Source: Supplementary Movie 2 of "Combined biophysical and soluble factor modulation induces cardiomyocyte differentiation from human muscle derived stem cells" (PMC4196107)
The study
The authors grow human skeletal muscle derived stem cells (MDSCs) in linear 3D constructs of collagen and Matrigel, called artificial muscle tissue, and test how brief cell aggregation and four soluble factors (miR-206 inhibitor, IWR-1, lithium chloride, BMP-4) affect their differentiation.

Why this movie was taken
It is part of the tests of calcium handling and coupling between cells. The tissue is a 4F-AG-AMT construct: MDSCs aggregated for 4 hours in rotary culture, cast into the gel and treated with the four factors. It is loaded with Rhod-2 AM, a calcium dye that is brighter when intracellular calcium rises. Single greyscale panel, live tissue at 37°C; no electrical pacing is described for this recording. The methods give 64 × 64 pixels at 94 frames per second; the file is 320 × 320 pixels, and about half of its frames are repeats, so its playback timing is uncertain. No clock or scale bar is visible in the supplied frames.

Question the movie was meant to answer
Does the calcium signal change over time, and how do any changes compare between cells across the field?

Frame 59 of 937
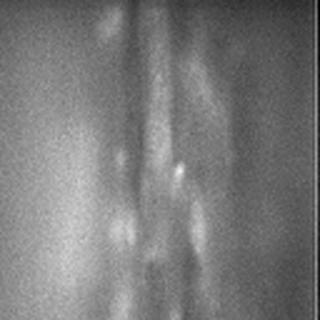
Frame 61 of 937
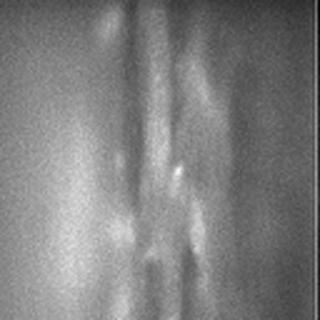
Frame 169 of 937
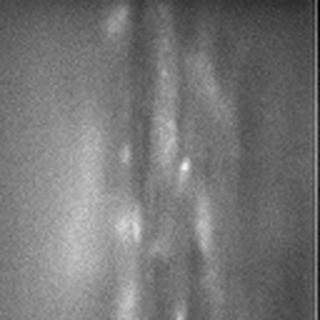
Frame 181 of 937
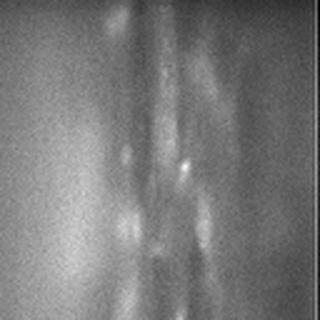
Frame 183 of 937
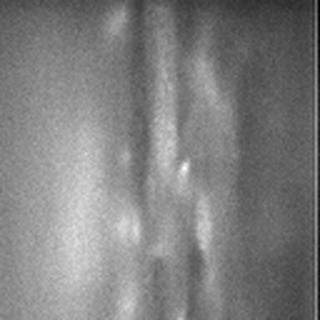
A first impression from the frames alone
Unpaced muscle-derived tissue beats spontaneously, with a calcium rise followed by a twitch. Frames and notes: fifteen Rhod-2 rises occur with no pacing described, about 62 file frames apart on average. Rhod-2 peaks 4-6 frames after onset, and the long-axis slide usually peaks at 9-15, when the signal is already falling. Nearby tissue barely changes, so illumination or a pure motion artefact is a poor explanation. Established: mature skeletal fibres are electrically isolated and nerve-driven, so automatic group beating is more like cardiac or immature muscle. Inference: pacemaking plus coupling is present, and calcium release drives the twitch. The role of the four factors is untested without a control.

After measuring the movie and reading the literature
Lab-grown human muscle beats without pacing
In one strip of lab-grown human muscle, calcium rose almost together in all five measured regions in 15 of 15 beats and a twitch followed, which is what the authors already report, although sideways movement of the field was not predicted by these calcium rises.

What cannot be tested comes first. The movie has no motion blocker, voltage signal, coupling blocker or calcium-source drug, and there is no untreated calcium movie. Cause, coupling route, calcium source and the factors' role stay open. Everything below concerns one field of one construct.

The reader's observation is real. Calcium rises 15 times, 42 to 78 file frames apart (CV 0.20). With tissue movement cancelled, all 15 rises remain in each of five regions, and within every beat the regions reach half-height within 1.8 frames, less than the two-frame sampling step. The background changes 1.6%, against 11-20% in the cells, so flicker or pure motion is very unlikely. The flank does lead the other regions by under one frame in 13 to 15 of 15 beats; a fast wave and unequal dye or focus kinetics cannot be separated.

The twitch follows calcium in 14 of 15 beats; in the beat at frame 245 no clear delay is resolved. Its peak comes about 14 frames after calcium onset, while the dye signal is falling. Calcium onsets predict 79% of held-out long-axis movement. Calcium size does not predict twitch size, and one beat has normal calcium with a weak twitch.

The paper already reports the main result: all constructs beat, untreated ones included, and 4-factor transients are synchronous over the field. Figure 6a plots this field; its two onset lines match the first two of the 15 rises. The nearest other paper, from the same group, found beating with synchronised and unsynchronised cells in untreated tissue (PMC3984572). Stem-cell-derived skeletal bundles beat as well (PMC5760720), so beating alone does not show heart-cell identity. Movie 1 also beats (1 of 1).

A pacemaker and coupling between cells are reasonable inferences. Connexin-43 staining and few multinucleated cells favour coupling over one fused fibre. 'Calcium release' is not shown.

The whole field also sways sideways, about 18 pixels. Calcium onsets do not predict this (R2 -0.02), which could mean another contracting region out of view. Against that, 6 of 16 rightward peaks fall just before an onset (chance 1.85, p = 0.007), and the rate is unstable and close to the calcium rate. Recoil, bath or stage movement explain it at least as well. The practical point is firmer: the late shoulder of trace B in Figure 6a is largely movement, because the raw strap signal falls from 151 to 131 and the stabilised one to 145.

Verdict: confirmed, ordinary and already published.

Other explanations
1. Motion or focus artefact creating the rises: ~2%. Against: rises remain in 15 of 15 after stabilisation and precede motion in 14 of 15; five mid-cycle lateral swings give no rise in the stabilised map. For: raw strap, band and spindle traces are contaminated by motion.
2. Illumination flicker: <1%. Against: background 1.6% versus 11-20%.
3. Unreported pacing: ~2%. Against: CV 0.20, stated spontaneous.
4. Synchrony through one fused fibre or a shared driver rather than gap junctions: ~20%. For: not excluded at this sampling. Against fusion: several separate strands, and only ~2% multinucleated cells in 4F-AG-AMT (Fig. 4c).
5. Stretch helping to trigger beats: ~10%. For: 6 of 16 lateral peaks just before an onset, p = 0.007. Against: 0 of the last 7, and 10 of 16 not followed within 6 frames. The contraction itself pulling the field back would also place a peak just before onset, so this p-value does not show triggering.
6. Origin of lateral sway: variable recoil of this strip or bath/stage movement ~75%; a second contracting region out of view ~25%. No fixed reference in the field.

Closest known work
Nearest: PMC4196107 (source, opened in part): same movie, same finding. Then PMC3984572 (opened at matched passages): same group's untreated human MDSC tissue, Rhod-2, spontaneous beating, with synchronised and unsynchronised cells in one tissue and less steady rhythm than iPS tissue; differs in lacking the factors. PMC5760720 (opened at matches): hPSC-derived skeletal bundles contract with spontaneous calcium transients. PMC7810870 (opened at matches): mouse fat-derived beating cells, synchronised calcium. PMC2262151 (opened at matches): skeletal-muscle Sk-34 cells contract spontaneously. Left as new here: only the measured calcium-to-twitch delay (expected physiology) and the lateral sway that contaminates raw traces.

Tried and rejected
My first version called the sway a faster 1.9-Hz rhythm: withdrawn, because it is 1.66 Hz by peak count and changes between halves. It also said lateral swings do not reliably precede rises: corrected, 6 of 16 do. A check (slow tracker) returned nothing; replaced by a check. Circular-shift null in a check was weak; replaced by permuted intervals. 'Corner' and 'gap' areas rejected after stabilisation (motion R2 0.97 and 0.86). Movie 1 tracking in a check hit its search limit; redone in a check. The r = 0.90 between calcium size and preceding interval is expected from incomplete decay and not used.

